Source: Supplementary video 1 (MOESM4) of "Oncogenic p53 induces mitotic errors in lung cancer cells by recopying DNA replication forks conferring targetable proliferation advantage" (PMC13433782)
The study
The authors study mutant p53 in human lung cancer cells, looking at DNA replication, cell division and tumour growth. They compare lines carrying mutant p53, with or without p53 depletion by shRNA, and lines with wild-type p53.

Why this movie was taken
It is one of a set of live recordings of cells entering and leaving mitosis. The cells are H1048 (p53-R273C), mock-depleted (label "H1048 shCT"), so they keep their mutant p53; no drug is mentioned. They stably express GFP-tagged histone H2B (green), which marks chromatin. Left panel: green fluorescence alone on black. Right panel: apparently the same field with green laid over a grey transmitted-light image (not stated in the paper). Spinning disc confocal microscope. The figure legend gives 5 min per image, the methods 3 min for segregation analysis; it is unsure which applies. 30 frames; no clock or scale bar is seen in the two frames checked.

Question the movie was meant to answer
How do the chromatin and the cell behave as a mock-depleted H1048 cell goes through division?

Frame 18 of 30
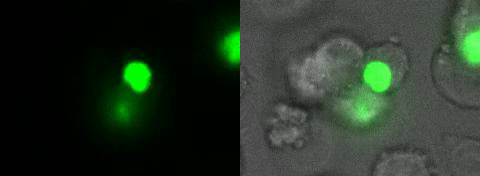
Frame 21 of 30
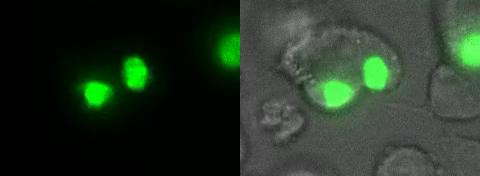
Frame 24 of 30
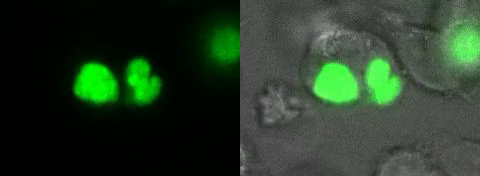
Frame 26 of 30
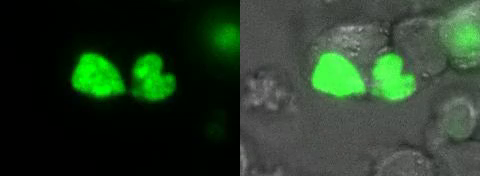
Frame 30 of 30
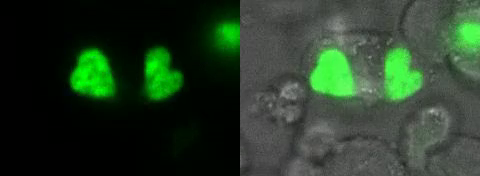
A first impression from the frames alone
A possible late chromatin tether persists into interphase, long after the first strand disappears. The strand between the masses in frame 17 is not resolved afterwards. Yet from frame 26 both re-formed nuclei point at each other across a faint, narrow H2B signal, and their facing sides flatten once it fades. In other human cells, chromatin bridges pull nuclei into points along the bridge axis. Inference: one ultrafine or thin bridge lasted from anaphase to early interphase and then failed. This would matter for DNA damage after mitosis in a cell keeping mutant p53. The signal is close to the detection limit, and two dim tapering tips could look the same.

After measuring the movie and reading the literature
Sister nuclei briefly point together, perhaps still linked
In one dividing lung cancer cell, the two daughter nuclei pointed at each other across a faint spot of DNA-marker signal for three frames and then became blunt, as if a leftover link had given way, but two separate tips lying very close together would look the same.

Whether the two nuclei were joined cannot be decided from this movie. A model with two closed tips and an empty gap of up to about 5 px fits frames 26-28 almost as well as one with material right across. That test cannot prove even the strand visible in frame 17 to be continuous, so video of this quality lacks the power.

What is seen is still specific. In this one cell, which keeps mutant p53, chromatin strands link the masses in frames 15-17, and the authors mark them with arrows. The nuclei reform with broad facing sides. In frames 26-28 both point at one spot near the lower edge of the cell. The left point is sharpest in 28 and gone by 30; the right side flattens a frame earlier. The nuclei move apart meanwhile.

Between the points, blur from the outer edges predicts 28, 25 and 17; the video shows 49, 50 and 44. The excess holds at three mask thresholds, is borderline at 29 and within error at 30. So dim material reaches much closer to the sister nucleus than the bright outlines suggest. None of 5 control sister pairs exceeds its own error limit, although one p53-depleted H1048 frame gives +14 and two nearly touching non-sister nuclei give a false +28.

I favour a thin chromatin bridge, or its stretched stubs, giving way at frames 28-30, at 45%. Two closed tips are nearly as likely (40%): the right nucleus has a dim flange facing its sister from frame 24. The cell may also be binucleate, but a neighbour hides the boundary. Tether, tension, breakage and any role of mutant p53 are inference.

Three parts of the first reading do not hold. Continuity from frame 17 is unsupported, since frames 21-24 show no excess. 'Ultrafine' does not suit a link seen with a histone marker. 'Long after' means 11-13 frames from frame 15, or 33-65 minutes given the paper's conflicting intervals.

The paper shows bridges at anaphase and telophase and binucleated cells in this line, but I found no late tether in the parts I read. Elsewhere the biology is known: nuclear strings between H2B-GFP nuclei that break or lead to binucleation, bridges that deform nuclei, and actomyosin-dependent breakage. This is at most one further example. Z-stacks with a BAF or LAP2beta marker would settle it.

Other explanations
1) Two closed, dim tips or thin flanges very close together or overlapping in projection, shaped by spreading, a contact or the midbody, with no continuous DNA. Probability 40%. For: a closed 3-5 px gap reproduces the signal; the right nucleus has a dim flange facing its sister from frame 24; H1048 shp53 frame 17 briefly has a corner facing its sister without a visible link; bright granular material lies between the nuclei in 27-30. Against: paired, mutual pointing is not explained, and was not seen in the 5 control sister pairs.
2) Binucleate cell or regressed furrow, the cytoskeleton pulling both nuclei toward the old midzone. Probability 10%; it can coexist with a bridge. For: one apparent outline from about frame 21; the paper marks H1048 shCT cells as binucleated. Against: rounded daughter bodies look separate in 18-20, and a GFP-negative neighbour hides the boundary.
3) Blur or compression alone. Probability 5%. For: saturated, compressed video; false positive of +28 for non-sister H460 nuclei at 2.2 px. Against: the main gaps are 7-10 px, luma and green agree, and an empty strip of 9 px or more fits visibly worse.

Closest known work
Nearest: PMC3343085 (opened). H2B-GFP imaging of human mammary cells with telomere dysfunction: bridges persist as nuclear strings, then break, persist (still seen at 21.3 h) or lead to furrow regression and binucleation at 4.6-12.0 h. Same: marker, strings between reformed nuclei, breakage. Different: cell type, cause, functional p53.
PMC12528419 (opened): intact bridges put nuclei under LINC-dependent tension and elongate them along the bridge; after RhoA depletion, nuclei with broken bridges are less deformed. Same: shape change tied to a bridge. Different: mainly HeLa and BE cells with bridge and actin markers.
PMC7347108 (opened): induced bridges persist into interphase and need actomyosin to break; GFP-BAF is used because histone reporters are compromised by stretching. Different: induced, much longer bridges.
PMC10131833, PMC8160109, PMC8699595, PMC12940321: search openings only.
What is left as new: only a possible single example in an untreated p53-R273C lung cancer cell. One search for mutant p53 with late bridges found no direct match.

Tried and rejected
Distance-based blur sum: showed no clear excess; its line missed the saddle and it overstates blur at points. Mask at threshold 120: leaves the dim flange out and inflates the excess; repeated at 60, 80, 100. First luma fit returned nothing. First closed-gap test had a wrong normalisation that piled signal at the strip edges; discarded and rerun. Frames 19-20 also show excess (+34, +19) but one nucleus is defocused. Cell partition in transmitted light: unreadable. Simultaneous flattening: rejected. My first probability for a bridge (55%) was lowered after a check.

